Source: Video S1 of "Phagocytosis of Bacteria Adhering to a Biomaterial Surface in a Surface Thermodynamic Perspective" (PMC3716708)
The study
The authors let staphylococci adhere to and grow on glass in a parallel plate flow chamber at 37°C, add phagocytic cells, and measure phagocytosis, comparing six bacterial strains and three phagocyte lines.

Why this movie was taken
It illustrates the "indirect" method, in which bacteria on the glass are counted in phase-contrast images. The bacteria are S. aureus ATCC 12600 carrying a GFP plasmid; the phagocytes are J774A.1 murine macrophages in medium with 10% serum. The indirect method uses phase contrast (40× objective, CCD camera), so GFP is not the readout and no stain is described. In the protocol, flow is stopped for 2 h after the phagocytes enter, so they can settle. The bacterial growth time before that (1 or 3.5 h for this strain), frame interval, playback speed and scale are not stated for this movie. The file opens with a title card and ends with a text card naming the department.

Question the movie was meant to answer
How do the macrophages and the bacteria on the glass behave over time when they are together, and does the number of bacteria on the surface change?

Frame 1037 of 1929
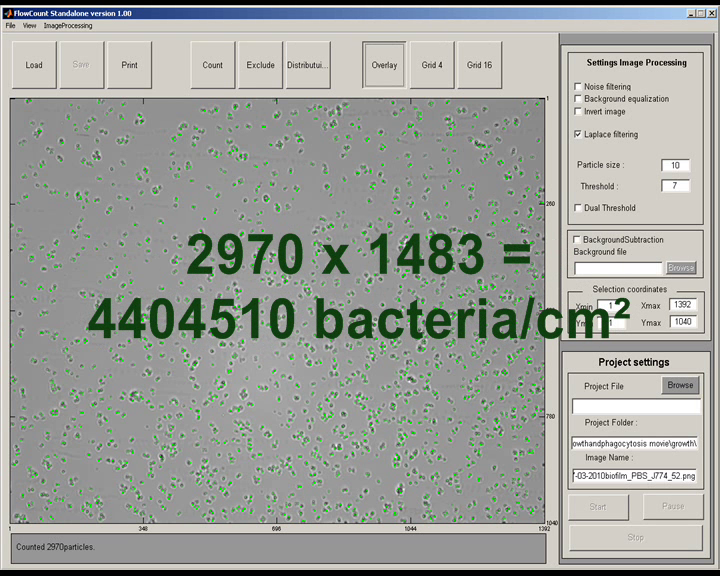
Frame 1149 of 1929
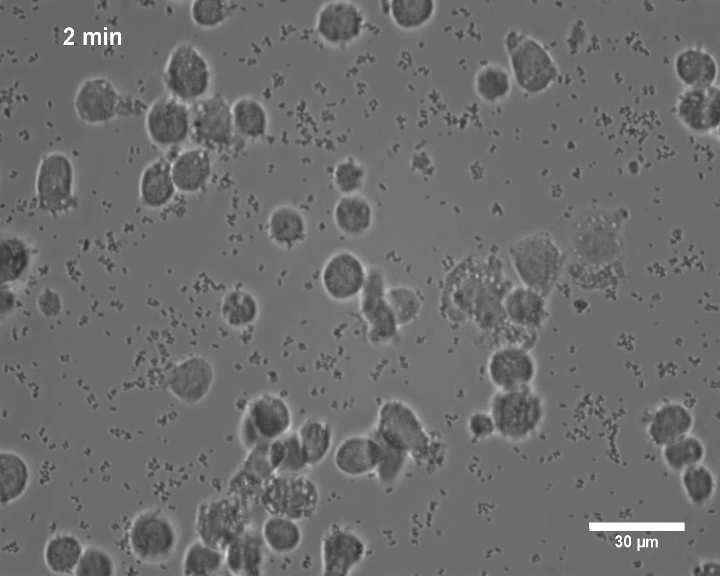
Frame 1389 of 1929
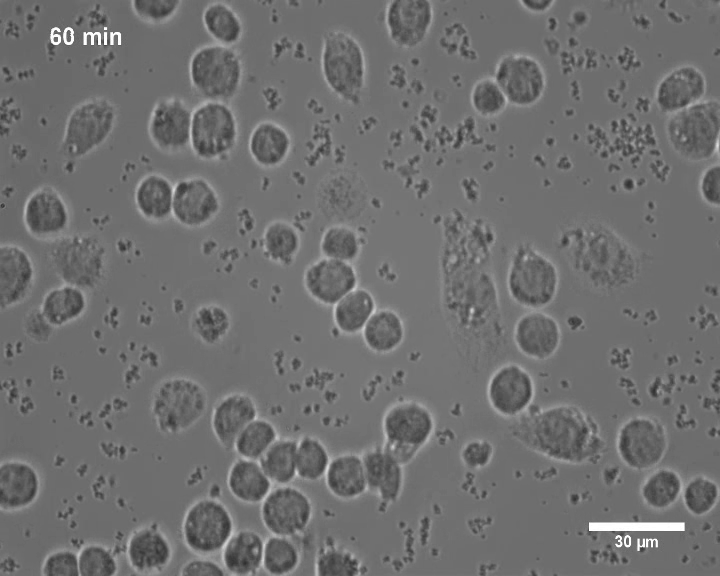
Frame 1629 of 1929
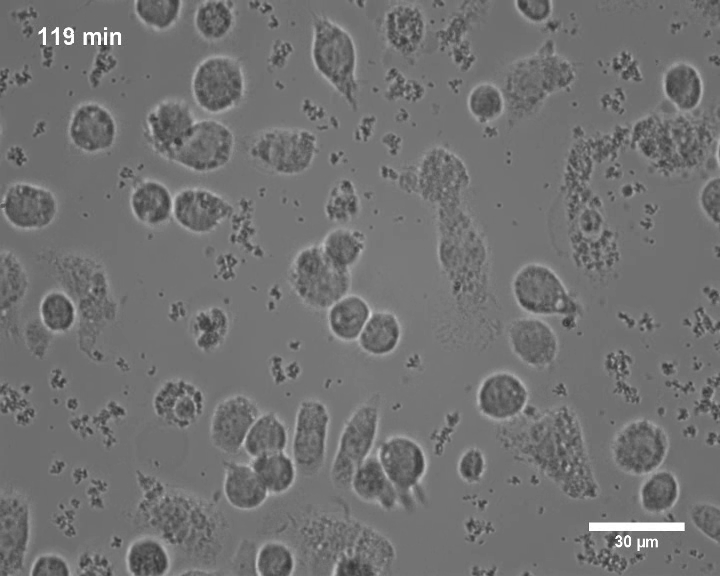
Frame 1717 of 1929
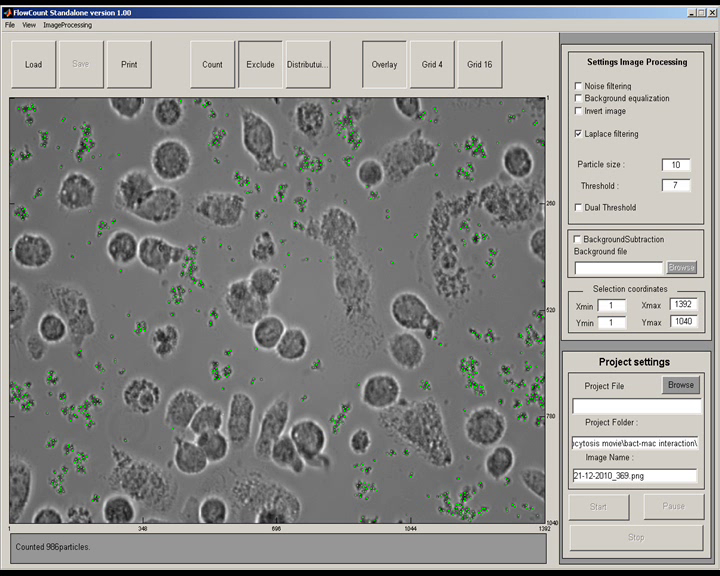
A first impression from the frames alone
Macrophages appear to go through an active, quiet, then active sequence. At 2 to 17 min several macrophages are ruffled, flattened or elongated. By 30 to 60 min most of these are round with few protrusions. From about 84 to 119 min many are again elongated or flattened, and whole patches disappear. A shared quiet period is not expected if each cell simply spreads gradually after landing. Possible causes are rounding after a first meal, loss of weak early adhesions, a temperature or medium change when flow stopped, or a later chemical cue such as complement fragments or bacterial peptides building up in still medium. The impression comes from sampled images, without a scored time course.

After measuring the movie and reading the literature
Macrophages round up, then stretch out again
In one movie, tracked macrophages are on average rounder at about 30 to 46 minutes than before or after, but only 3 of 35 cells are stretched both early and late with a round interval between, and edge movement does not pick up again.

The first reader saw macrophages spread or ruffled early, round in the middle and elongated late. The average shape change is real; a shared active, quiet, active programme is not shown. Controls needed to test its cause (no bacteria, killed bacteria, pre-warmed medium, a replicate) do not exist here, and the only other movie is a fixed z-stack.

Against the programme: only 3 of 35 tracked cells are elongated early, round in the middle and elongated late; 15 never elongate. Re-seeded tracks again give 3 of 39 and 3 of 34. Edge motion and speed are high on arrival, fall within about 25 min, and do not rebound. Restarts scatter from about 47 to 111 min. At 50-72 min elongation is still no different from 32-46 min.

For the dip: early elongation exceeds the 32-46 min value in 25 of 35 cells and late elongation in 27 of 35, with area in agreement. It holds when tracks start at 17 or 119 min instead of 44 min, and shuffled cell histories do not reproduce it. Hand outlines, not blind, show 27%, 6%, 27% elongated at 17, 44 and 119 min. The windows were taken from the first reader's impression.

Focus is a trap. It drifts in the quiet window and is reset at about 75 min, changing darkness and halos, so 'few protrusions' cannot be trusted. Aspect ratio does not step there.

Bacteria lost beside cells fall from about 36 per window to about 3 at 28-44 min and recover to about 20. Most of this is supply: reachable bacteria fall as well, and loss per reachable bacterium only about halves, with its lowest value at 84-92 min. Loss beside a cell early does not predict its rounding (rho 0.16, p=0.36, n=35), which weakens the first-meal explanation.

The likeliest account is ordinary: freshly injected cells ruffle and spread, round up, and later polarise individually. This is inferred; early stage drift only suggests a settling period.

The paper reports endpoint bacterial counts, not macrophage shape (Figures 1-4 and S1-S3). The movie joins steps of different dates, and a hidden gap between 0 and 1 min is likely. Early ruffling then elongation is known in CSF-1-treated macrophages. What is left as new is a modest average round interval in one field.

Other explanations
(a) Rounding after a first meal, about 10%. AGAINST: tested per cell, bacteria lost beside a cell early do not predict rounding (AR drop rho 0.16, p=0.36; AR in the quiet window rho 0.23, p=0.19; n=35). One weak hint FOR: area drop rho 0.31, p=0.07. Loss is a crude proxy for uptake and most cells have 0-4 events, so not excluded.
(b) Shared late chemical cue, about 10%. FOR: area and elongation rise together from about 90 min. AGAINST: restarts spread over 47-111 min; direction of movement not tested; no control.
(c) Disturbance restarting cells at 45-50 min, about 5%. FOR: a stage shift at 45-48 min precedes elongation of cells 8, 50 and 38. AGAINST: of 7 cells printed, 2, 5, 43 and 49 do not clearly respond.
(d) Focus or segmentation artefact, about 10% for the shape dip, high for 'few protrusions'. FOR: defocus grows in the quiet window. AGAINST: AR unchanged by the refocus; dip survives two re-seedings and hand outlines.
(e) Chance grouping of independent bouts in one small field, about 10%. FOR: few cells, scattered minima. AGAINST: shuffle test.

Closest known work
Nearest opened: PMC5483887 (review): CSF-1-deprived macrophages given CSF-1 ruffle within a minute, spread maximally in about 5 min, then polarise, elongate and move. Same: early ruffling and spreading, later elongation. Left as new: an average round interval at about 30-46 min in J774A.1 on a staphylococcal lawn, without a defined stimulus, in one field.
PMC4305281 (opened): peritoneal macrophages on glass start to take spindle form by 2 h. Same: elongation after plating. Differs: primary cells, endpoint shape, no dip, no adherent bacteria.
PMC3172284 (title and opening only): bacteria, osteoblast-like cells and macrophages on a surface, seeded at the same shear rate; no macrophage shape course in the part seen.
PMC7658463 (title and opening only): macrophage shape after S. aureus engulfment by electron microscopy, endpoint.
PMC5088226 (title and opening only): smooth muscle cells round up, then spread and migrate; different cell.
PMC3716708 (source, opened): no shape time course.

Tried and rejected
Whole-frame contrast, halo and dark-area curves show a hump at 30-75 min that ends in one step at the refocus; rejected as evidence of rounding. Classifier total area is support only, its leave-one-out bias being largest at 44 min (1.31). First bacterial-loss count replaced by one with shifted-mask controls; control loss also dips at 36-52 min and rises after 60, so raw rates were not trusted. First-time swept area falls by construction, not used. The earlier claim of a tenfold fall in feeding was narrowed once supply was divided out. First-meal link tested per cell and not found. A first segmentation run gave no output. Searches for a refractory period and for J774 replating kinetics gave no match.

